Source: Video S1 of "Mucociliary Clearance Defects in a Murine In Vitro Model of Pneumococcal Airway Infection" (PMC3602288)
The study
The authors grow mouse tracheal epithelial cells at an air-liquid interface until they carry beating cilia, add live Streptococcus pneumoniae to the apical (ciliated) side, and examine ciliary beating, fluid flow along the surface and cell structure.

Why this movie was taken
It belongs to the high-speed video recordings of ciliary beating. Six panels are shown: cultures with D39 (wildtype pneumococcus) at 0, 1, 2, 3 and 4 h, and a control at 4 h; what the control received is not stated. The images are greyscale, apparently phase contrast viewed from above, with no fluorescent markers. The methods give 100 or 125 frames per second, recordings of 2 or 2.6 s, at room temperature; the exact rate and playback speed of this file are not stated. The hour labels are separate recordings, not a running clock. No scale is given.

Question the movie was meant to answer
How do ciliary beating and the appearance of the epithelial surface compare between the time points after adding pneumococci, and with the control?

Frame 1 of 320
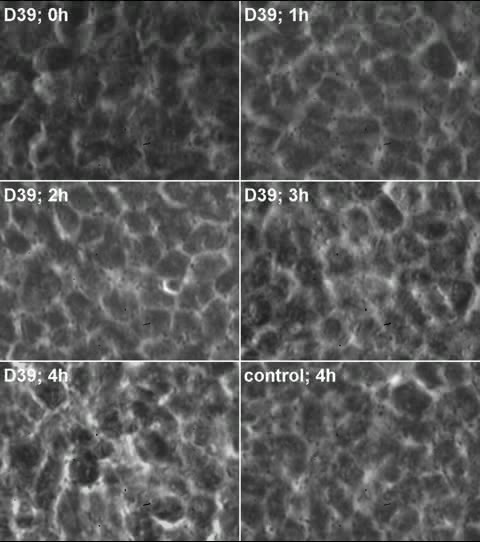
Each panel looks down on a mouse tracheal epithelium, a sheet sealed by tight junctions in which ciliated cells sit among non-ciliated, mostly secretory cells, above basal cells. In such cells, ATP-driven dynein slides the microtubule doublets of each cilium, and hundreds of cilia per cell beat together to push fluid and trapped microbes along the airway. The experiment asks whether this clearance machinery, and the sheet carrying it, withstands live pneumococci. In other work, the D39 strain's pore-forming toxin pneumolysin and its hydrogen peroxide have slowed cilia and injured epithelial cells, so both are candidate agents here.

At this instant the epithelium is a continuous mosaic in every panel, with polygonal apices meeting at phase-bright borders. The borders form a fairly even network at 1 and 2 h. At 3 h, and more so at 4 h, the surface is rougher, with dark rounded profiles and thick, bright, irregular borders, whereas the 4 h control stays flatter. That could mean cells are rounding or swelling and the surface is losing its level, but different fields, focus and illumination could contribute. The black specks recur at the same place in several panels, so they are not bacteria. Beating cannot be judged from one frame: it must show as flicker over the cell apices.

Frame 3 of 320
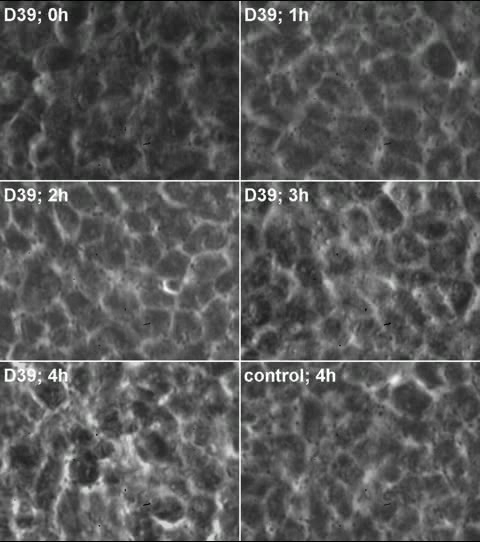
Cilia are probably already sweeping over some of these cells, because the phase texture above the apices shifts while the sheet beneath stays put. In the 0 h culture, pale streaks and patches fade or reshape between fixed bright borders. The middle of the 3 h field changes too, where fine bright lines appear across the cells, and the control changes over many apices. A bending ciliary tuft alters the light path within milliseconds, whereas cell shape changes take far longer, and whole-field drift would have moved the borders as well.

The 1 and 2 h cultures shift over fewer apices. The rough 4 h D39 surface is not still either: between its dark rounded cells near mid-field, a pale streaked patch dims sharply while the profiles around it hold. One dimming does not prove beating. Every fifth frame of the file is a repeat, which fits a 2.56 s recording at 100 frames per second, so this step is probably about 16 ms, a fraction of a beat. Repeated flicker at the same apices is needed to establish beating.

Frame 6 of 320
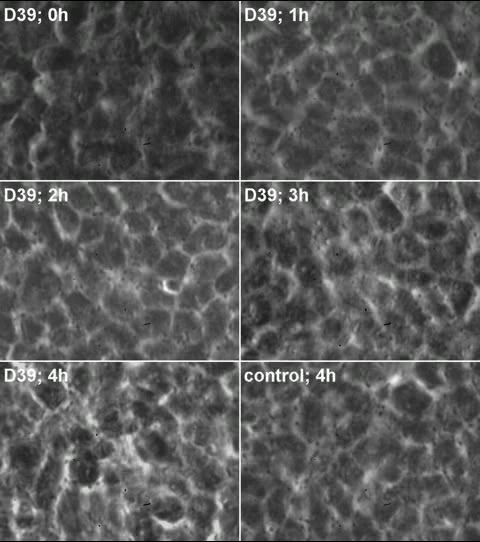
Ciliated cells in the 0 h culture are probably carrying their tufts through another part of the beat. Over one apex near the middle of the field, a diffuse pale area gathers into a compact bright patch and strengthens, while the neighbouring borders hold still. This is what a bundle of cilia would do as it bends together and refracts more light. A rising patch is still only part of a cycle; its fading and return would make the case for beating.

The 4 h D39 epithelium shows the same kind of event. The pale streaked patch between its rounded cells, which had dimmed, brightens again to its starting level in about three frames, so cilia probably still move there in spite of the distorted surface. The 3 h epithelium keeps changing over several apices around and right of centre. Apices near the middle of the 1 h field and one cell group at 2 h dim by a smaller amount, and texture shifts widely in the control. The cell mosaics themselves do not rearrange.

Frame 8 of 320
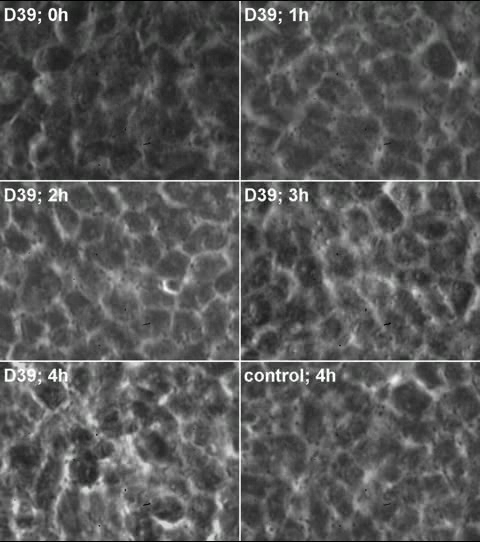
Cilia over a cell near the middle of the 0 h culture have probably moved on to another phase of the beat. The compact bright patch that formed there earlier is still present partway through this interval, then fades back into the grey apex while the surrounding cell borders stay put. A rise and fall within about five frames, roughly 40 ms at the likely recording rate, suits dynein-driven bending and is far too quick for cell remodelling. One excursion is not yet a rhythm, so a return is still needed to call it beating.

The 4 h D39 epithelium has already gone further: its pale mid-field patch dims for a second time, after dimming and recovering since the first frame, which is already a cycle and suggests beating cilia on a damaged-looking sheet. The 3 h epithelium also changes over its middle, where pale streaks weaken and a rounded cell outline becomes clearer. Apices brighten near the middle of the 1 h field and over a cell left of centre at 2 h, and outlines sharpen toward one side of the control. Every culture so far shows some rapid apical motion.

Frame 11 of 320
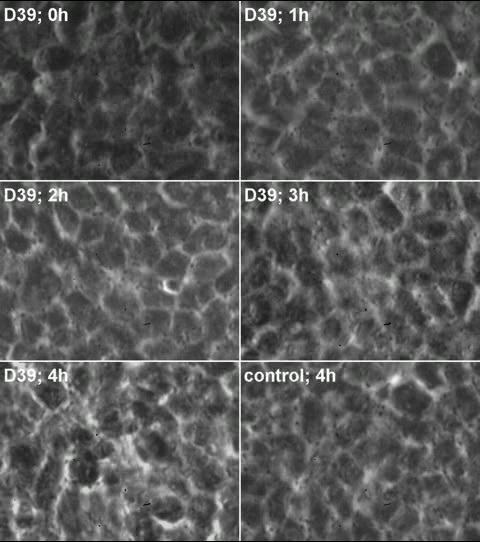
Cilia in the 1 h, 3 h and control cultures are probably swinging back through their strokes, because the changes seen over their apices in the last interval now reverse. At 3 h, the rounded cell outline that had become clear turns pale and diffuse again. The dark-edged cell at 1 h softens, and the curved outline toward one side of the control breaks into patchy texture, while neighbouring borders stay fixed. A dense tuft lying over an apex would blur what is beneath it and reveal it again as it moves on. This back-and-forth strengthens the case for beating and argues against cell reshaping.

At 0 h, texture still shifts mid-field without the compact patch clearly returning. At 2 h, one apex left of centre dims while another brightens, as tufts at different phases would. In the 4 h D39 culture the pale mid-field patch stays dim for about two frames and then starts to brighten again. Two dimmings and recoveries in 11 frames amount to roughly one cycle per 5 to 6 frames, so some cilia there are beating, and the rough surface does not mean they have stopped.

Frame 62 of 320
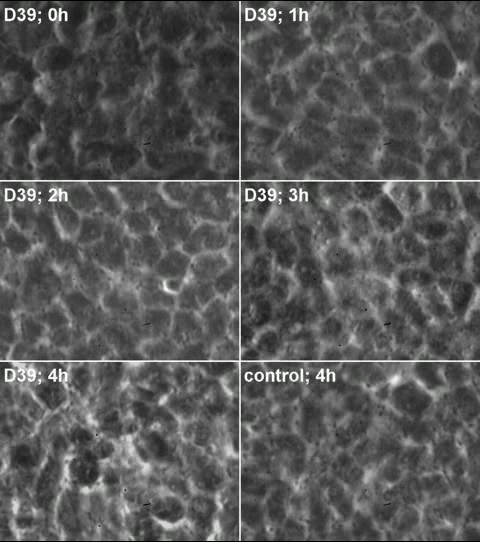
Cilia in the 3 h culture still appear to be beating: over cells in the middle of the field, an oblique pale streak lengthens and brightens, then shrinks back within about ten frames, while the surrounding borders stay fixed. Allowing for the repeated frames, that is about 12 to 13 beats per second if the camera ran at 100 frames per second, plausible for dynein-driven cilia at room temperature; warmer mouse trachea typically reaches about 20 [PMC12566158]. At least some cells there keep enough ATP and intact axonemes to drive strokes, despite the rough surface.

The same holds for the 4 h D39 epithelium. Its pale mid-field patch, with fine streaks that rearrange inside it, brightens twice in these ten frames, and a cell below it and a dark rounded cell near the edge of the field also flicker, each at its own pace. The thick borders and rounded profiles around them stay fixed. Apical texture shifts widely at 0 h and in the control, over groups of cells at 2 h, and over a smaller group near mid-field at 1 h. The sheets themselves do not remodel over these 51 frames, about 0.4 s.

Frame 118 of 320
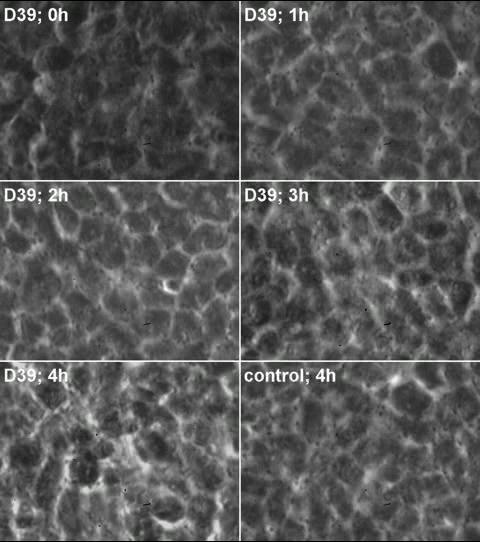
Cilia in the 3 h culture keep beating at the same place rather than having twitched once. The oblique streak over the mid-field cells is again long and bright, and the pale patch at a nearby cell border dims and brightens once within about ten frames, which matches the earlier rate. Roughly five beats should have passed since the last note, so axonemal dynein there probably still has a steady ATP supply, which would be unlikely if these cells had already been lysed. At one cell toward the right of that patch the flicker has weakened to about half its earlier strength over the last 40 frames, without a change in place.

The 4 h D39 epithelium also keeps its rhythm: the pale mid-field patch is bright at the start of these ten frames, dims, returns and dims again, close to the pace it had before. Beating therefore persists in cells that sit among rounded profiles and thick borders. The cell mosaics hold their shape in every culture, so the rough 3 and 4 h surfaces are standing differences between recordings, not damage happening here. Apical texture still shifts at 0 h, at 2 h and in the control, and over a small group of cells at 1 h.

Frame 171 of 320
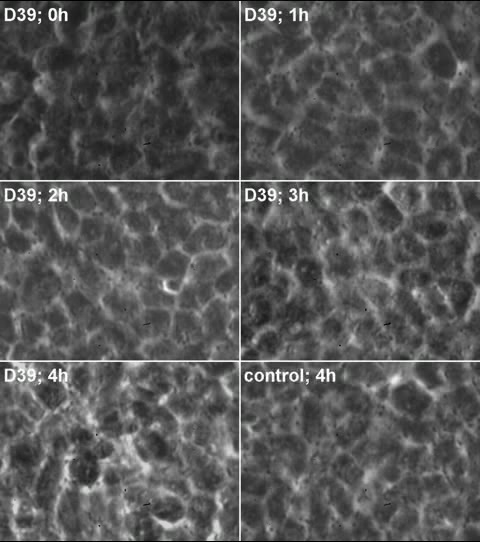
Ciliated cells in the 3 h culture and the 4 h control are still beating, with no sign of slowing after roughly five more beats. At 3 h, the oblique streak over the mid-field cells is drawn out partway through the latest ten frames and short again by the end, in the same place as before, and the cell whose flicker had weakened is back to full strength. In the control, mottled texture shifts over several apices while the borders stay put, so four hours in culture does not by itself silence the cilia, although the control's treatment is unknown.

The 4 h D39 culture is beating as well, nearly 1.4 s into the recording: the pale mid-field patch brightens, dims and brightens again over these ten frames, and the cells near it flicker at their own rates. What differs from the control is extent. Flicker is confined to a few cells or cell groups, while in the control it covers much of the field. Fewer ciliated cells, partial loss through injury, or poorer focus on an uneven surface could each explain that. Flicker shows that motors work, not that strokes are coordinated enough to move fluid. No sheet remodels over this half second.

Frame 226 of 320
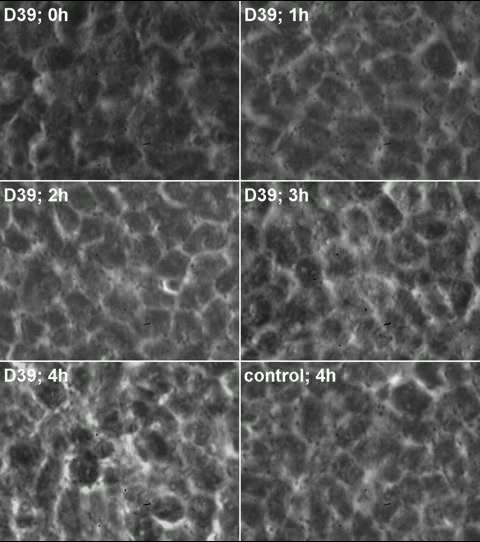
Cilia in the 3 h culture are still completing strokes in the same patch. The oblique pale streak across mid-field cells is weak at first, appears within about two frames, persists for several more and shrinks by the end, so the surface returns to nearly its starting look in about ten frames. This supports the earlier rate without visible slowing, though viewed from above it does not separate power stroke from recovery.

The activity is not confined to that patch: it runs as a band of several cells across roughly a third of the field, while other rounded cells show little flicker. Ciliated cells are naturally interspersed with non-ciliated ones, but injury could also be uneven: if pneumolysin is acting, cells with many pores would probably lose ATP and ion balance before their neighbours.

The 4 h D39 epithelium still beats in a few places, its pale mid-field patch rising and falling twice in these ten frames between unchanged rounded profiles. Cells there have evidently not lost the ATP their axonemes need. Apical shifts continue at 0 h, at 2 h and in the control, and over a small group at 1 h. No culture's cell mosaic has changed, so damage does not visibly progress here.

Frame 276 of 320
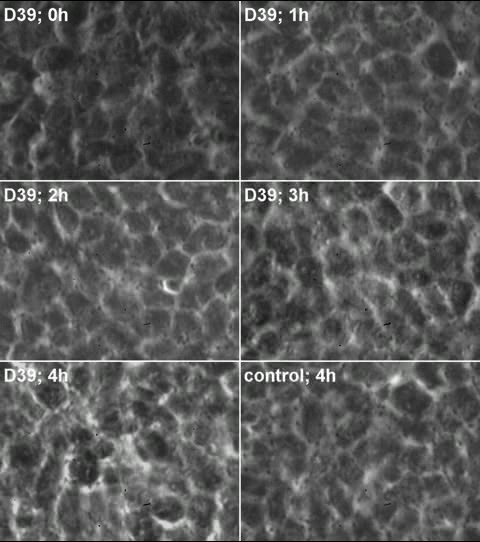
Cilia at 3 h are still beating in the same patch, about 2.2 s into the recording if the camera ran at 100 frames per second. Along one mid-field cell border, a pale arc shrinks to a compact bright spot and then spreads back along the edge within about ten frames, while the oblique streak beside it remains traceable. A tuft bending over that edge and returning would do this. The similar cycle length suggests that dynein's ATP supply is holding in these cells.

At 2 h, apices left of centre brighten and dim twice in ten frames, so cilia beat there faster than at 3 h. The bright hook at one cell edge keeps both its limbs and does not move, so it is probably a fixed border or adherent material rather than a tuft. In the control, a dark apical patch shifts in contrast between fixed borders.

The 4 h D39 cells that were beating earlier still are: the pale mid-field patch brightens, dims and brightens again, and a cell below it completes a slower cycle. Their rounded surroundings are unchanged, so the surface relief and the ciliary motor vary independently within this recording.

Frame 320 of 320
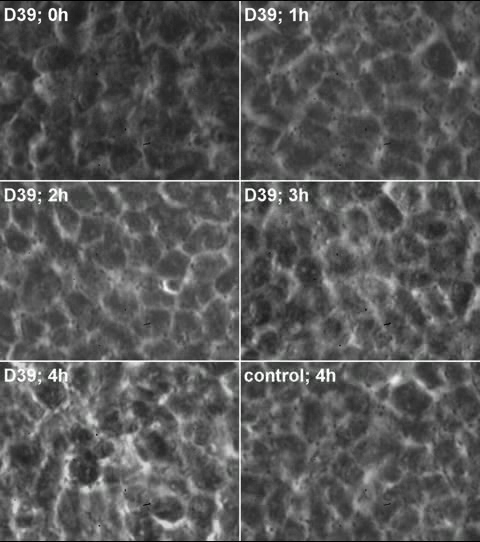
Cilia in the 3 h culture are still beating as the recording ends. A dark rounded cell beside the mid-field patch is veiled and then clears again within about ten frames, while the pale arc nearby condenses and spreads back. A tuft sweeping over fixed apices would do both, so the axonemes there probably keep their ATP supply.

The 4 h D39 epithelium ends with the same rough relief and with its cilia still going: the pale mid-field patch brightens and dims twice more, at about 21 beats per second if the camera ran at 100 frames per second, and a cell below it runs at about 16. Apical texture also shifts at 0 h, at 2 h and in the control, and over a small group of cells at 1 h. No culture has stopped beating.

Motion does not decline smoothly with time, since the 1 h field flickers over the smallest area and 3 h over about as much as the control; field choice and focus probably matter. At 4 h the surface is most distorted and flicker covers about half the area seen in the control or less. Pneumolysin can remodel actin in cells it does not lyse [PMC3659287], so a rough surface over working microtubule axonemes is possible, but this movie identifies no agent.

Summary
Airway ciliated cells clear microbes by ATP-driven dynein bending, which sweeps tufts of cilia over an epithelium sealed by junctions. The cell mosaic stayed in place in all six cultures over 320 frames, probably 2.56 s at 100 camera frames per second because every fifth frame is a repeat, so any damage across the hours shows only as differences between separate recordings. Cilia beat from start to end in every culture, including 4 h with D39. Taking that frame rate, typical rates are about 12 to 13 beats per second at 3 h, in a band of several cells, and mostly 11 to 21 at 0 h and in the 4 h control. At 4 h with D39, two neighbouring sites beat steadily at about 21 and 16 per second between rounded profiles and thick bright borders. Dynein's ATP supply therefore probably held in those cells. Strong flicker covers roughly a third of the field at 0 h, 3 h and in the control, a quarter at 2 h, a fifth or less at 4 h D39 and least at 1 h. Pneumolysin or peroxide could have roughened the surface, but neither is visible here.

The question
The movie answers that beating persists at all times, while the surface changes. Cilia visibly move at 0 h (frames 3 to 8), at 1 and 2 h (frames 1 to 11), at 3 h (frame 62 and the whole kymograph), at 4 h with D39 (frames 1 to 11, 52 to 62 and 310 to 320) and in the 4 h control (frame 171). The surface is an even mosaic at 1 and 2 h, rougher at 3 h and roughest at 4 h, while the control stays flatter (frames 1 and 320). Another recording from this study, at 2.5 h with D39, also shows cells beating. The beating area at 4 h is smaller than in the control, but at 1 h it is as small, so this is weak evidence for loss. One field per condition, unknown control treatment and possible focus differences limit it, and flicker does not measure fluid flow.

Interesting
1. At 3 and 4 h, beating continues although the surface is rough. Pneumolysin is known to bind and remodel actin in other systems, at doses that lyse few cells [PMC3659287]; the actin-supported cell surface might give way while microtubule axonemes keep working. That beating persists is clear; the cause is a guess. Filming one field for 4 h, then staining F-actin and acetylated tubulin, with a membrane-integrity dye and a pneumolysin-deficient strain, would test it.

2. The 3 h cells share a narrow, slow range of rates, whereas the other fields hold cells at widely different rates. Mild energy or ion stress, a cooler dish or simple culture variation could do this. Confidence is low with one field. Repeats with temperature control and an ATP or calcium reporter would separate these.

3. Within one 3 h cell, its two edges flicker about half a cycle apart, and the stronger edge weakens by about half around frames 80 to 120 before recovering. Neighbouring cells in the band beat at slightly different rates and do not keep step. The offset could be a tuft sweeping from one edge to the other, and the fading could be cilia drifting in and out of phase. The offset is well measured, the cause uncertain because tufts overlap. Side-view imaging with tracer beads would test coordination and flow.

